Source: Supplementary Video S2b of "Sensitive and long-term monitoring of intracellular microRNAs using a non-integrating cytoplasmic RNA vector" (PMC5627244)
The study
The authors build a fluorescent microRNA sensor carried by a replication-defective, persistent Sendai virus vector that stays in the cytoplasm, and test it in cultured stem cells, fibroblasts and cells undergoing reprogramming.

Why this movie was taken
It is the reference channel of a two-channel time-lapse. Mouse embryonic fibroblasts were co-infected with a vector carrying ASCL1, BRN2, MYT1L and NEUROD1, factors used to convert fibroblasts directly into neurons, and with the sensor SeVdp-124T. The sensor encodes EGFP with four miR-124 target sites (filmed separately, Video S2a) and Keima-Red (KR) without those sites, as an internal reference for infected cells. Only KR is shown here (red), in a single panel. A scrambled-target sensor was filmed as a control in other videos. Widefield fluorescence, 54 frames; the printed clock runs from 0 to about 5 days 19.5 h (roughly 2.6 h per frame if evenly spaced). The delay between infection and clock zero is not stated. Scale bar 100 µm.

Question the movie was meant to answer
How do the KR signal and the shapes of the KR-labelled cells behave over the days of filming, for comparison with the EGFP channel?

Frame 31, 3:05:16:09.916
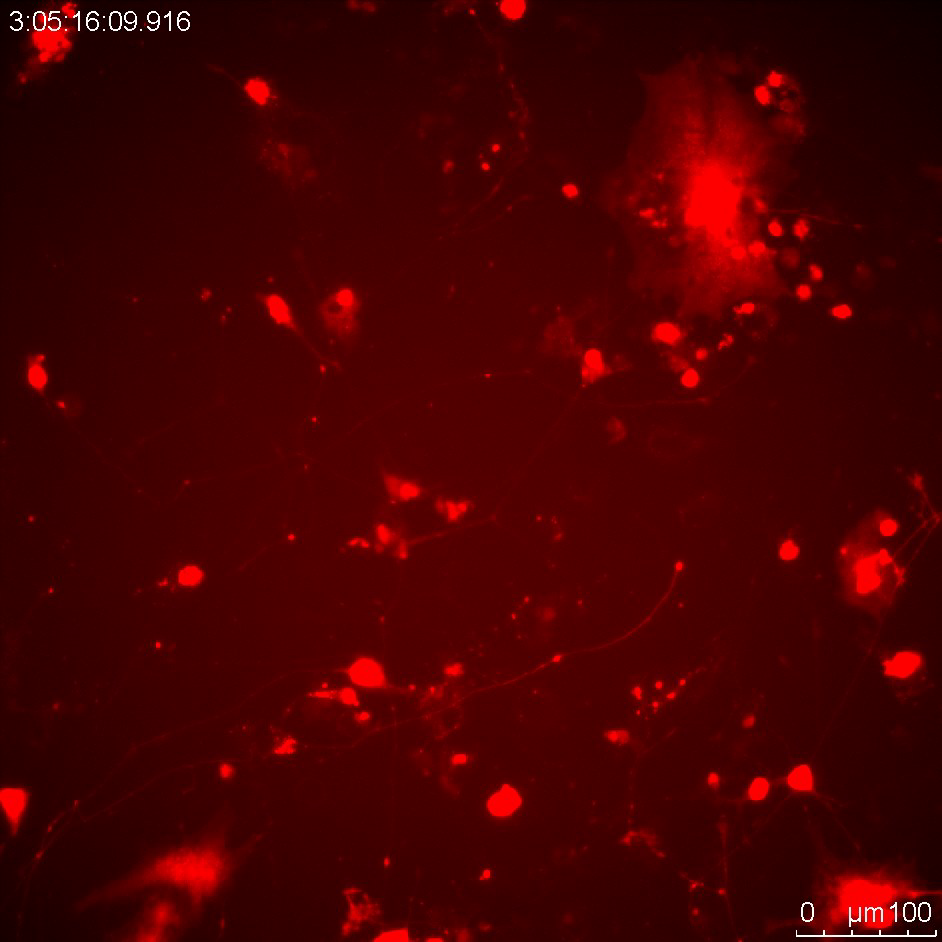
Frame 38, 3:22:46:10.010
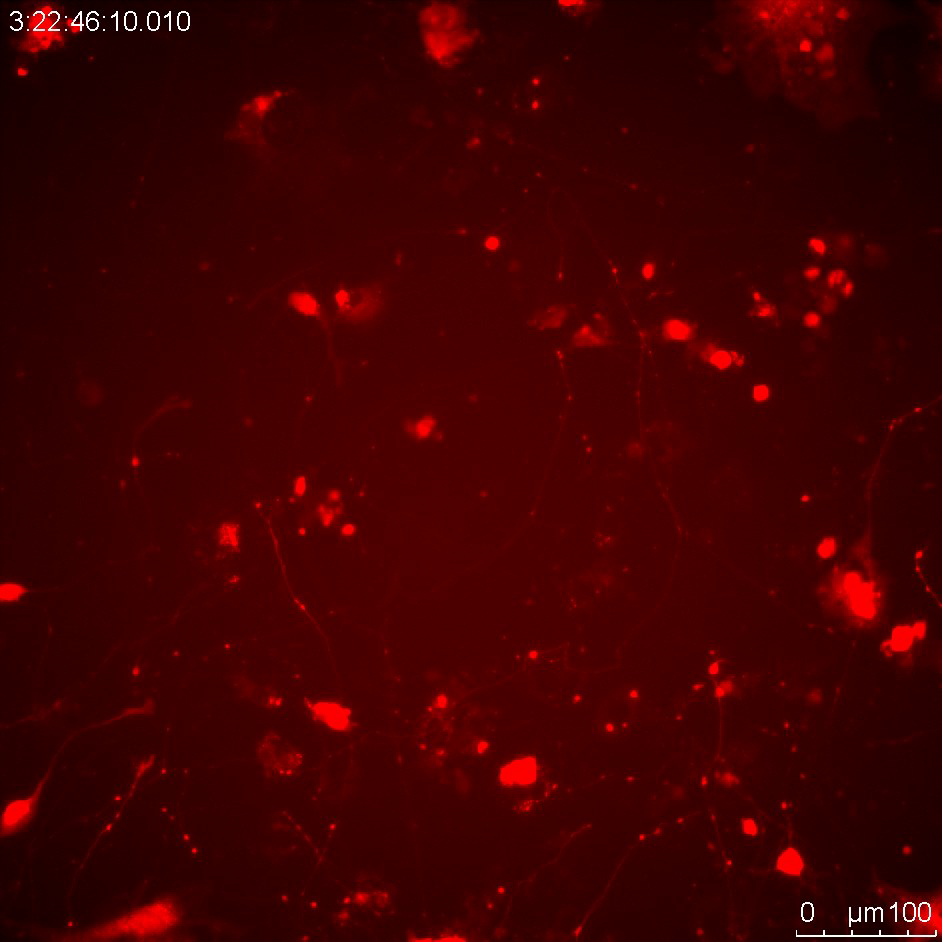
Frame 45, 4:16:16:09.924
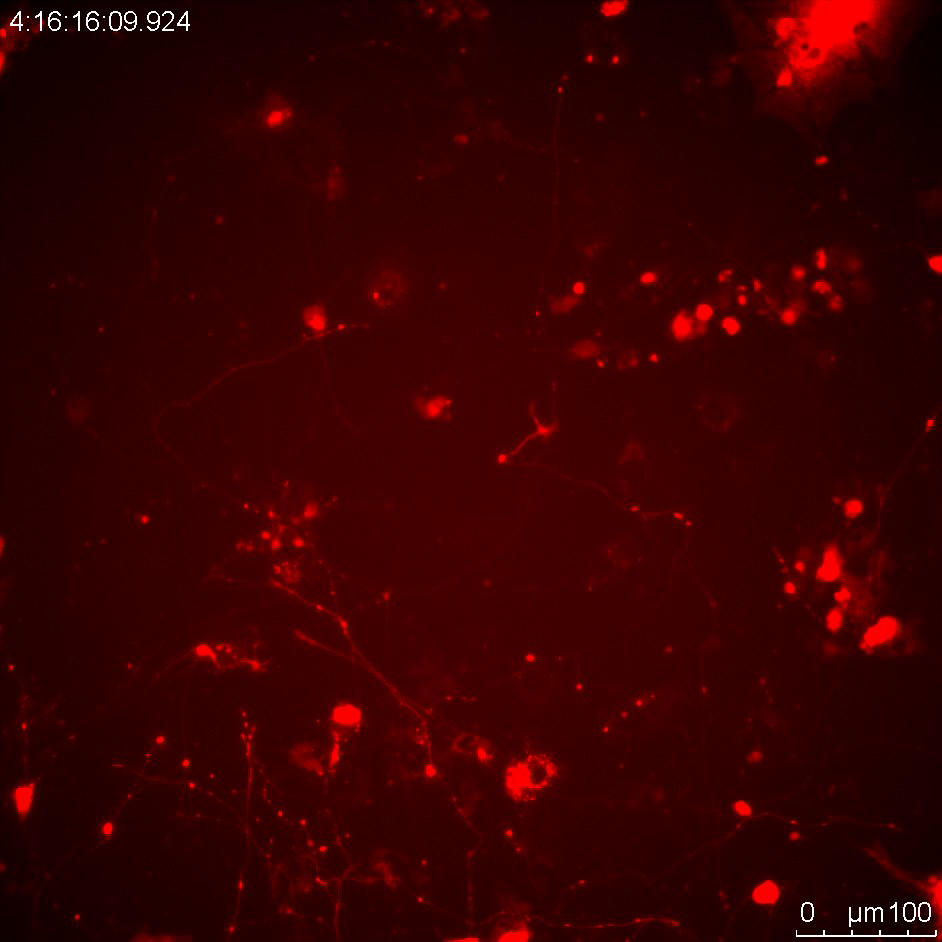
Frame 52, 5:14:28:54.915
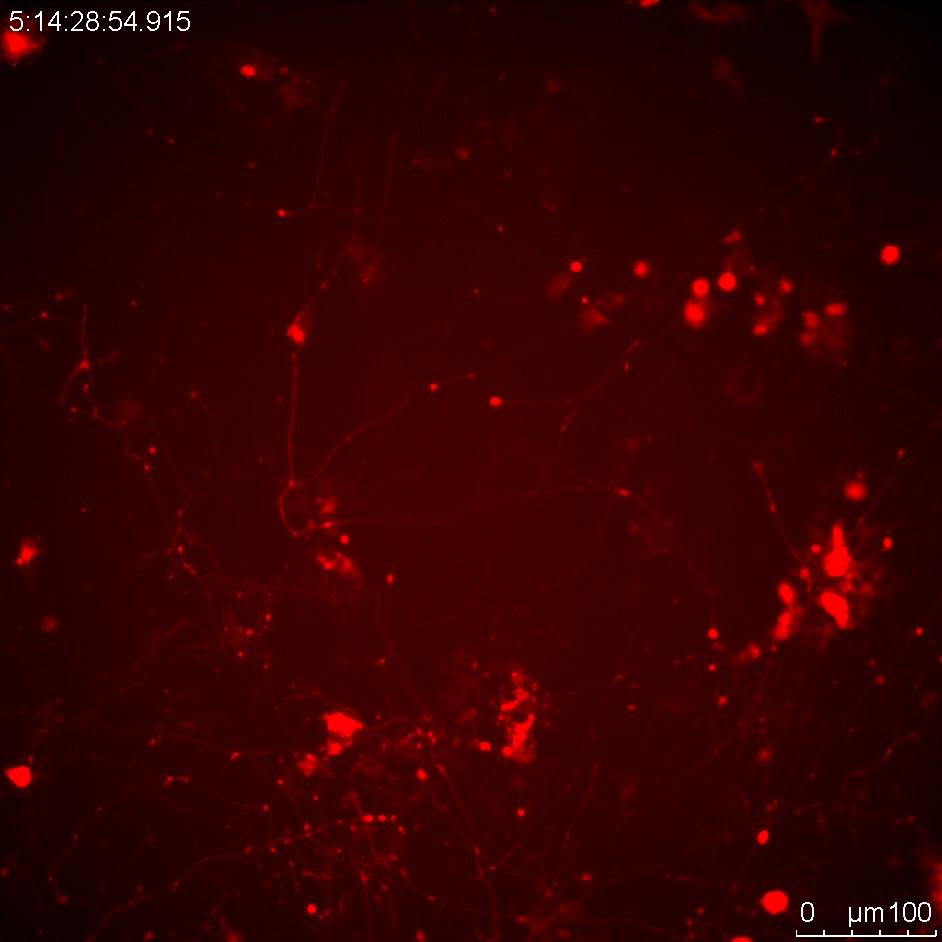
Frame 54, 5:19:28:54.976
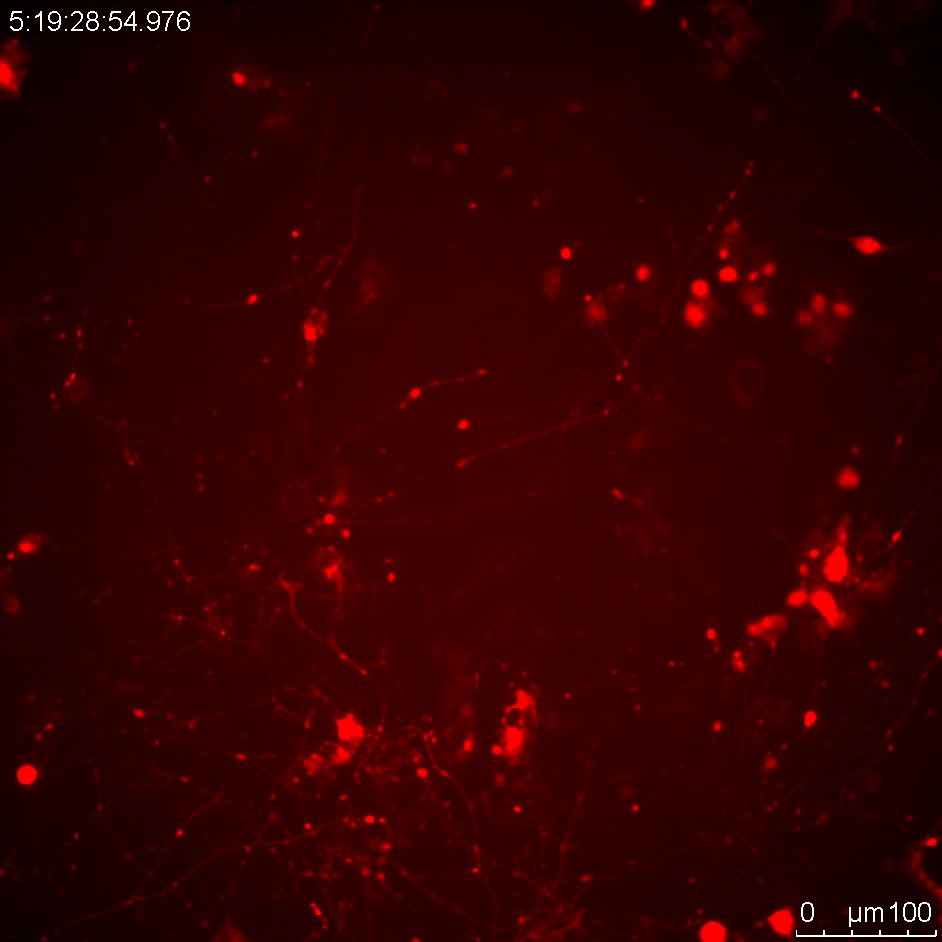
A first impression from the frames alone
A neuron-like cell migrates about 100 µm, stops beside a dim cell and stays there for about 2.5 days. Seen: between frames 29 and 31 the small cell moves about 100 µm in 5 h along its leading process. By frame 32 it lies against a dim, mottled KR-poor body. From then to frame 54, about 60 h, its soma stays within roughly 20-40 µm, and it separates only slightly from the neighbour while processes come and go around it. The notes describe the translocation and later processes but not this long arrest after contact. Inference: the soma may switch from migration to a settled state when it meets a particular partner, although passing neurites did not stop at this cell. Loss of traction, maturation with time, or a chance stop would look similar. Identity across the recording gaps is assumed.

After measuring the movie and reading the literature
One young neuron-like cell stops roaming beside a neighbour
One cell among fibroblasts being turned into neurons crawled over 100 µm, touched a mottled neighbour and then stayed nearby for 60 hours even after the two drew apart, but with only one verified stop we cannot tell whether the contact, a general slowing of the culture or chance caused it.

The test this idea needs, whether migrating cells stop more often after contact than without it, cannot be run here. Only one stop was verified. The field has one such event after frame 9, and 9 of 9 checked candidates in the scrambled-sensor field were not clean stops.

What is seen in that one cell is clear. The companion EGFP movie separates the EGFP-bright traveller from its EGFP-poor neighbour. It moves about 103 µm in 5 h (frames 29-31), takes a further 50 µm step to frame 32, then remains within 25 µm of its mean position for 59.7 h.

The description needs two corrections. The neighbour was bright when met and faded afterwards (KR 113 at frame 30, 17 at frame 54). And the cells touched for only about 10 h, stayed close for about 23 h, and then lay clearly apart, 30-57 µm from traveller centre to partner edge. Continuing soma contact therefore does not hold the cell in place, although contact could have triggered the stop.

Against a role for contact: cells with a KR neighbour within 35 µm did not take shorter steps, and one other EGFP-bright bipolar cell approached or touched a red-only body at the same place in frames 12-14, then left. Tracked objects slow overall, from about 13 to 5 µm per interval, and 7 of 8 tracks spanning both periods slow.

Against my own reading, a general loss of motility: the traveller stopped at frame 33, but the population slows only from frame 37. The control field slows in 11 of 12 tracks at a high threshold but only 7 of 13 at a lower one. The traveller is more confined than most persistent objects: in the tightest 4 of 17 here, tighter than 43 of 44 in the noisier control field. None of the 10 other persistent objects had travelled as far beforehand, so they are weak comparisons. A partnerless cell on the left kept moving to frame 34.

I put general slowing at about 40%, a contact trigger at 25%, an ordinary pause at 20% and tethering at 13%. Maturation, adhesion, culture ageing and the state of the partner are all untested.

The passages read in the paper, Figure 2 and the supplement text do not discuss soma migration. Saltatory migration with pauses and final stops is known in native neurons (PMC5483635; PMC5847171). What remains new is one example in a converting fibroblast. Many stops, filmed at 10 min intervals with a nuclear label and compared with and without contact, would settle it.

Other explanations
CONTACT-INDUCED STOP, about 25%. For: 1 of 1 verified stop coincides with arrival and precedes the population slowdown by about 4 frames. Against: 1 other EGFP-bright bipolar cell came close to or touched the EGFP-poor red body at that place in frames 12-14 (direct contact not certain, a round EGFP cell lay between at frame 14), then left and moved over 100 µm; that the body is the later partner is inferred. No step-size effect of neighbours. Contact ended after about 10 h without departure, so contact cannot be what maintains the stay, though it could have triggered it.
ORDINARY SALTATORY PAUSE that ran into later immobility, about 20%. For: the left cell alternates 20-43 µm steps with pauses of 2-7 µm. Against: none of its pauses approached 60 h.
TETHERING by own or crossing neurites, about 13%. For: processes above and below the soma in frames 39-54, a neurite passing in frames 44-47. Against: the stop precedes them. Untested.
ARTEFACT, about 2%: EGFP separates the cells, and the only late stage shifts (frames 28, 48) are small and corrected.
Partner dying or holding engulfed KR: inference only; Keima resists lysosomal breakdown (established knowledge), which would leave red without green.

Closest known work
Nearest opened: PMC5483635 (passages; review of cerebellar interneuron migration). Same: saltatory movement, arrests near particular cells or layers, cell contacts discussed. Differs: native neurons in tissue, pauses of 30-220 min or a standby over 16 h, soluble cues favoured.
PMC5847171 (opened, a check, passages): intrinsic control of pausing in cortical interneurons; differs - short pauses, no converted fibroblasts, no partner.
PMC7118143 (opened, a check, passages): migration of human iPSC-derived dopaminergic neurons by soma shape; no arrest after contact in those passages.
Not opened: PMC4245908, PMC7490296.
Left as new: one example of a long stop in a MEF undergoing neuronal conversion. No paper tracking this was found in nine title-and-abstract searches, which is weak evidence of absence.

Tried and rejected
KR-only tracking: the two cells merge and saturate in frames 32-35, so EGFP was used. The first automatic run accepted spurious frame shifts; it was repeated with shifts agreed by both channels and with only the two late stage shifts. Positive control: the tracker found the traveller's stop as the only event after frame 9 in its field. The S2c candidates were checked by eye and rejected, 9 of 9. Earlier claim withdrawn: that confinement is ordinary because '4 of 17 are as tight' (the traveller is one of the 4). Earlier contact duration (frames 32-41) shortened to 32-36. EGFP/KR ratio as a maturation clock: not usable because KR saturates. EGFP fell from 72 to 19 in the traveller; rising miR-124 and bleaching cannot be told apart.

